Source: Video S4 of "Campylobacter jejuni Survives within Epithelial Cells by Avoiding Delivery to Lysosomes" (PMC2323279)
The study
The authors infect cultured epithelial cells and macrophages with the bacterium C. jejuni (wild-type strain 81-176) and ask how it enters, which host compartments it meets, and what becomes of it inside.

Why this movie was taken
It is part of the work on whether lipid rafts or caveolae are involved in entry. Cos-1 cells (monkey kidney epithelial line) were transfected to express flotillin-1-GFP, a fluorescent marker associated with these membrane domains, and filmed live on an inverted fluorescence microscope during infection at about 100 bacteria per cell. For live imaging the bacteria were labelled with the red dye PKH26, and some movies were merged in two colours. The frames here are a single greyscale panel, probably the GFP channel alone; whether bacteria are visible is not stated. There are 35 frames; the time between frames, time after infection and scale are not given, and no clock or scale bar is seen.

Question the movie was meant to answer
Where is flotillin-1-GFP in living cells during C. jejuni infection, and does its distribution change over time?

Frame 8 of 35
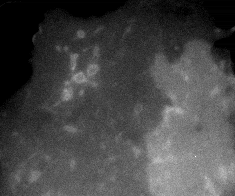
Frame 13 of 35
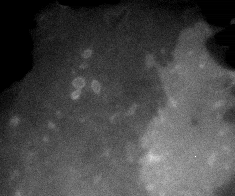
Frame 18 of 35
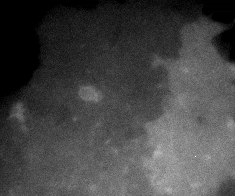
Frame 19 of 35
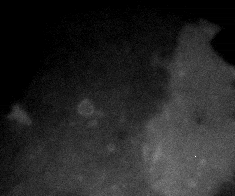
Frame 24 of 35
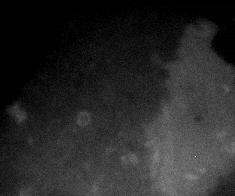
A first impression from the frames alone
A whole group of vesicles converges on the bacterial vacuole, fills its outline for one frame, and leaves a single large ring. Seen: in frames 16-17 the bacterial ring, an adjacent oval and two fainter bodies nearer the edge draw together. In frame 18 they are one compact body with signal across its interior. In frame 19 there is one wider ring with two faint bodies beside it, and by frame 20 essentially a lone ring with a dim lumen. Inference: the vacuole may absorb one or more neighbours. A filled interior followed by a cleared one could mean stacked membranes, or one vesicle indenting another just before merging. The notes weigh one second fusion, but the near-simultaneous loss of several bodies suggests a collective event. The signal drop at frame 19 could hide dim survivors, so this is less certain than the first merger.

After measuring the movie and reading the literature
Bacterial vacuole probably merges with one neighbouring vesicle
In one event in one infected cell, a vacuole holding a Campylobacter bacterium meets a small train of vesicles and comes out larger by about the membrane of one of them while another still seems to sit beside it, which fits the vesicle-by-vesicle fusion the authors already reported better than a mass merger.

What cannot be tested comes first: without a lumen dye or z-stack, this single-plane widefield movie cannot prove that membranes joined. Everything below concerns one event, in one vacuole, in one cell.

When Campylobacter jejuni enters this Cos-1 cell, flotillin-1-GFP vesicles gather at the cell corner and a few large ones move inward. The first reader saw a ring and three neighbours converge, fill one outline in frame 18 and leave one ring, and suggested collective absorption.

The convergence is real. Video S3 is the same recording in two colours, and a single red rod lies in the ring from frame 14, so this is a bacterial vacuole.

The collective reading loses to a simpler one. I took the sizes and brightness of ring, oval and third body from frame 17 and asked which combination fits later frames. At frame 17 the test rightly chose three separate bodies. At frames 18 and 19 the best fit was a ring enlarged by one oval, with a body the size of the third beside it; fully fused, unfused and oval-beside models all did worse. The ring grows from 5.45 to 7.21 px, near the 6.99 expected from adding the oval's membrane, and brightens. The 'filled' outline at 18 is mostly overlap: two bodies fit better than one, and the lumen was never dark.

Several measurements go against this. The display drops between 18 and 19, with more clipping and a 15-px jump of the bacterium, so a pause or refocus is possible. The ring recovers under half of the oval's signal, and half the group's signal is gone by frame 21. The side lobe, fitted freely, is nearer the oval's size, and the third body would need an unusually long step to reach it. By frame 20 it is nearly gone. The radius excludes a larger merger only weakly. An earlier merger at 13-14 first matches added membrane, then shrinks to added volume, so no rule is claimed.

I put fusion of the oval at about 65%, no fusion at about 20% and collective fusion at about 10%. There is no independent repeat: S2 is a fixed cell, and S1, with another marker, shows at most a loose parallel.

The authors already state that some bacterium-free flotillin vesicles fuse with the nascent vacuole, citing this movie. Fusion of macropinosomes is published for Salmonella compartments (reported) and Dictyostelium phagosomes, while Shigella's cluster without fusing. What remains is size bookkeeping of one ordinary event.

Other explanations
1. Collective fusion of all four bodies. For: all separate peaks vanish at 18; signal at 18 (15018) nearly equals 16343; free ring fit 7.92 at 18; 7.21 at 19 is only about 1.7 SD below 7.64. Against: all-fused models lose at 18 and 19 (5076 vs 4900; 4554 vs 4434); side body at 19-20. About 10%.
2. No fusion: bodies overlap, then dim, leave focus or depart unseen. For: single widefield plane, step and jump at 18-19, signal lost by 21. Against: unfused models lose at 18 (4980 vs 4900, before the step) and 19 (4572 vs 4434); ring stays larger for several frames. About 20%.
3. One vesicle indented into or engulfed by another. For: brighter interior at 18. Against: no inner ring resolved at 18-21; lumen only 34.8 to 42.3. Untested at this resolution. About 5%.
4. Swelling or flattening of the ring alone. For: ring later shrinks to 5.95, so size does vary without merger. Against: coincides with loss of the oval and a rise in ring signal. Overlaps with 2.
5. Pure display artefact. Against: the body at 18 precedes the step. Under 3%.

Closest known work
Nearest: PMC2323279 (opened), which states that bacterium-free flotillin vesicles fuse with the C. jejuni vacuole and cites this movie. Left as new: only sizes, signal and a suggested order for 1 event.
PMC7485983 (opened, passages): reports from its authors' earlier work that infection-associated macropinosomes can fuse with the early Salmonella entry compartment; no fusion detected for Shigella. Same: vesicles near an entering bacterium; differs in bacterium and markers.
PMC4868309 (opened, passages): Shigella macropinosomes surround and contact the vacuole, evidence against fusion. Same clustering, opposite outcome.
PMC13143211 (opened, passages): Dictyostelium macropinosomes cluster, dock and fuse with phagosomes, distinct vesicle pools in sequence. Same docking then fusion; different host and markers.
PMC6931108 (Salmonella vacuole growth and shrinkage): tried, not open; known only as a reference in PMC7485983.
PMC9203271 (abstract only): ion-driven macropinosome shrinkage.

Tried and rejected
Local-median normalisation exaggerates frames 19 on because the step has an offset; replaced by linear rescaling. Threshold segmentation merged touching bodies; replaced by discs with an empty-site null and ring fits. Free-width fit degenerate at 15; width fixed and bootstrapped. Stage drift rejected (<0.5 px at 18-19). f2 as a group survivor doubted: spots near its place already at 17 and 18. S3 as a replicate rejected: same recording. My first-draft claim of an area-not-volume rule was dropped: the earlier merger falls to the volume prediction within two frames. Searches 25, 28 and 34 added no nearer case.

